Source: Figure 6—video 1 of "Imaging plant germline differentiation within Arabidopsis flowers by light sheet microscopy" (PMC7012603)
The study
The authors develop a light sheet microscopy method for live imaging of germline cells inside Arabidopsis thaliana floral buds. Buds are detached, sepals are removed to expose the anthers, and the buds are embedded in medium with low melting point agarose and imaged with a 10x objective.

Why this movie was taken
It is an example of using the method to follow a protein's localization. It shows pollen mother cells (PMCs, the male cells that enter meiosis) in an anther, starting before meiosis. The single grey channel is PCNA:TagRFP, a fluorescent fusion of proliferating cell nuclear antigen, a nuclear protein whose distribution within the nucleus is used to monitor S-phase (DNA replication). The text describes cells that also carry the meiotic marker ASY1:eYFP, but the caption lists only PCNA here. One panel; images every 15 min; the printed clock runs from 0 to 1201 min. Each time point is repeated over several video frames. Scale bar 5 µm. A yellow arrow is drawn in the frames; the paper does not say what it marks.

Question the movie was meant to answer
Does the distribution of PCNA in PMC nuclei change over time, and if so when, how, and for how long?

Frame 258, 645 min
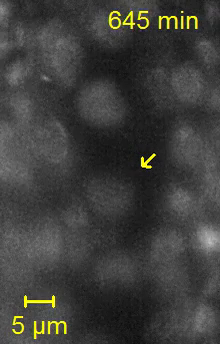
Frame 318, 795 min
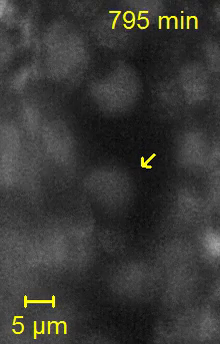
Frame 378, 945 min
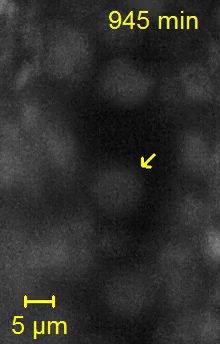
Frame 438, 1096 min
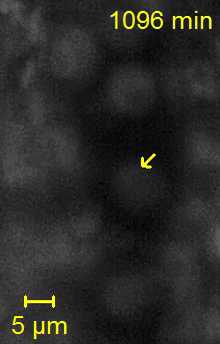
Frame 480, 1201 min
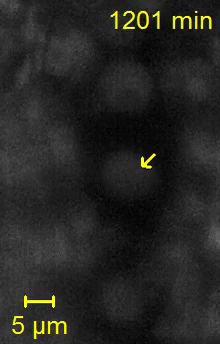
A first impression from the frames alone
The nucleolus-like gap moves to the nuclear edge and then changes sides repeatedly for about 10 h. Seen: a central PCNA-free gap lasts until about 540-555 min in the upper PMC, then becomes an off-centre gap or marginal bite (570, 615, 720, 780-795 min) whose side keeps changing, through to 1201 min. The arrowed nucleus shows a bite from about 525 min. Known: the nucleolus becomes peripheral during leptotene in Arabidopsis. Inference: a peripheral nucleolus may slide under the envelope, or the whole nucleus may turn slowly or in steps, on a scale that short recordings would miss. The displacement begins about 3-5 h after the speckles vanish, early relative to a 7 h G2. Section changes and 15 min sampling limit the reading.

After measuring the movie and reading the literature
Nucleolus reaches nuclear edge, then changes sides
In one of three pollen mother cells in this movie, the nucleolus-like hole in the nucleus moved to the nuclear edge about three hours after DNA replication, stayed on one side for over two hours, and was then seen on different sides before settling again.

What cannot be tested comes first: this movie is a partial projection with one nuclear marker, so neither depth changes nor the cause of movement can be resolved.

In pollen mother cells the nucleolus appears as a hole in the PCNA signal. In 1 of 3 cells followed, the upper one, the hole moves from near the centre (0.30 radii) to the margin (0.92 radii), mostly between 555 and 600 min. That is about three hours after its replication speckles fade, as the source paper already states.

Its side then changes, but not evenly for ten hours. It holds upper right until 735 min, is found on many sides until 1065 min (13 of 22 steps above 60 degrees), and rests lower right to the end. Six large steps survive when both fits must be strong. Simulations, a model-free measure and tissue checks support the measurement. Against it, the arrowed nucleus yields a false jump before any displacement, the fit fails on speckled time points, and the holds are only weakly better than shuffled data (p=0.048 and 0.16).

In Fig 6-video 2 only 3 of 7 nuclei could be read in ASY1; 2 of these 3 change side between strong fits, and one more does so in PCNA. In the 5 s zygotene movie, dark sectors in 4 of 6 meiocytes shift by 33-42 degrees per 80 s, more than any of 10 somatic nuclei (1-14 degrees). Two meiocytes are as still as somatic nuclei, and at 12 min the two groups overlap. Minute-scale motion therefore exists in some meiocytes, which makes a purely slow process unnecessary, but those sectors are not shown to be nucleoli.

The best account, inferred, is a nucleolus that reaches the envelope in late leptotene and is later moved with the chromatin in zygotene. Published work gives the stage of the peripheral nucleolus and the onset of SUN-dependent centromere movement in zygotene, without rotation of the envelope markers. Depth changes are the main rival and probably explain some steps; whole-nucleus turning is not excluded.

What is left as new beyond Cromer et al. (PMC11252379) is modest: the side of the peripheral nucleolus followed for ten hours in one cell. Since that paper places SUN-rich envelope over the nucleolus in every polarized cell, it would be worth asking whether the domain follows a roaming nucleolus. Hours-long 3D imaging with SUN or NUP54 and a nucleolar marker would decide.

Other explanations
1. Depth or projection change (about 20%). The published movie is a partial projection and is not listed as drift-corrected. For: the gap is shallow or nearly absent at 645, 750 and 855-870 min. Against: deep gaps on different sides at 765, 780 and 795 min, nuclear radius stable (mean 23.1, SD 1.0 px), no link to tissue change. Probably contributes.
2. Whole-nucleus rotation (about 11%). For: PCNA is featureless after S-phase, so it cannot be excluded. Against: envelope markers stayed still while centromeres moved in living Arabidopsis meiocytes, though over short recordings.
3. Indentation from outside the nucleus (about 4%). Against: the gap is traced outwards from the central nucleolus. The size match is weak evidence, since the fit radius is capped.
4. Noise or fit error (about 3% as a full account). Against: checks. For: false jump in the arrowed PMC; it may explain some weak steps.

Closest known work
Nearest: PMC11252379 (Cromer et al. 2024; passages read). Same: Arabidopsis male meiocytes, nucleolus central in leptotene then peripheral, rapid movements in zygotene/pachytene, no rotation of envelope markers, SUN-rich envelope always over the nucleolus. Left as new: the side of the peripheral nucleolus followed for 10 h, seen to hold and to change in 1 of 3 PMCs here.
PMC6559805 (Prusicki et al. 2019; passages read): nucleolus scored central or peripheral in live movies; side not scored in the passages read.
PMC4203904 (EdU time course; passages read): central early, peripheral late leptotene; G2 about 7 h. The earlier arrival here is the source paper's own 3.5 h result.
PMC7012603 (source; passages read).
PMC4263375 (mouse; abstract only): telomere movement and nuclear rotation.
Sheehan & Pawlowski 2009 (maize): not opened, known here as cited in PMC11252379.

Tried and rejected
Regular turning or period: roaming-phase angles no more ordered than shuffled (750-1020 min p=0.48). Arrowed PMC as a second case: rejected, includes a false early jump. Lower PMC: unreadable. Four of 7 ASY1 nuclei in Fig 6-video 2: too few strong fits. Somatic patches beside the PMCs in the main movie as still controls: no clear nucleolus; replaced by 10 somatic nuclei in Fig 5-video 4, which separate from PMCs at 80 s but not at 12 min. Tissue jolts as the cause: no correlation.

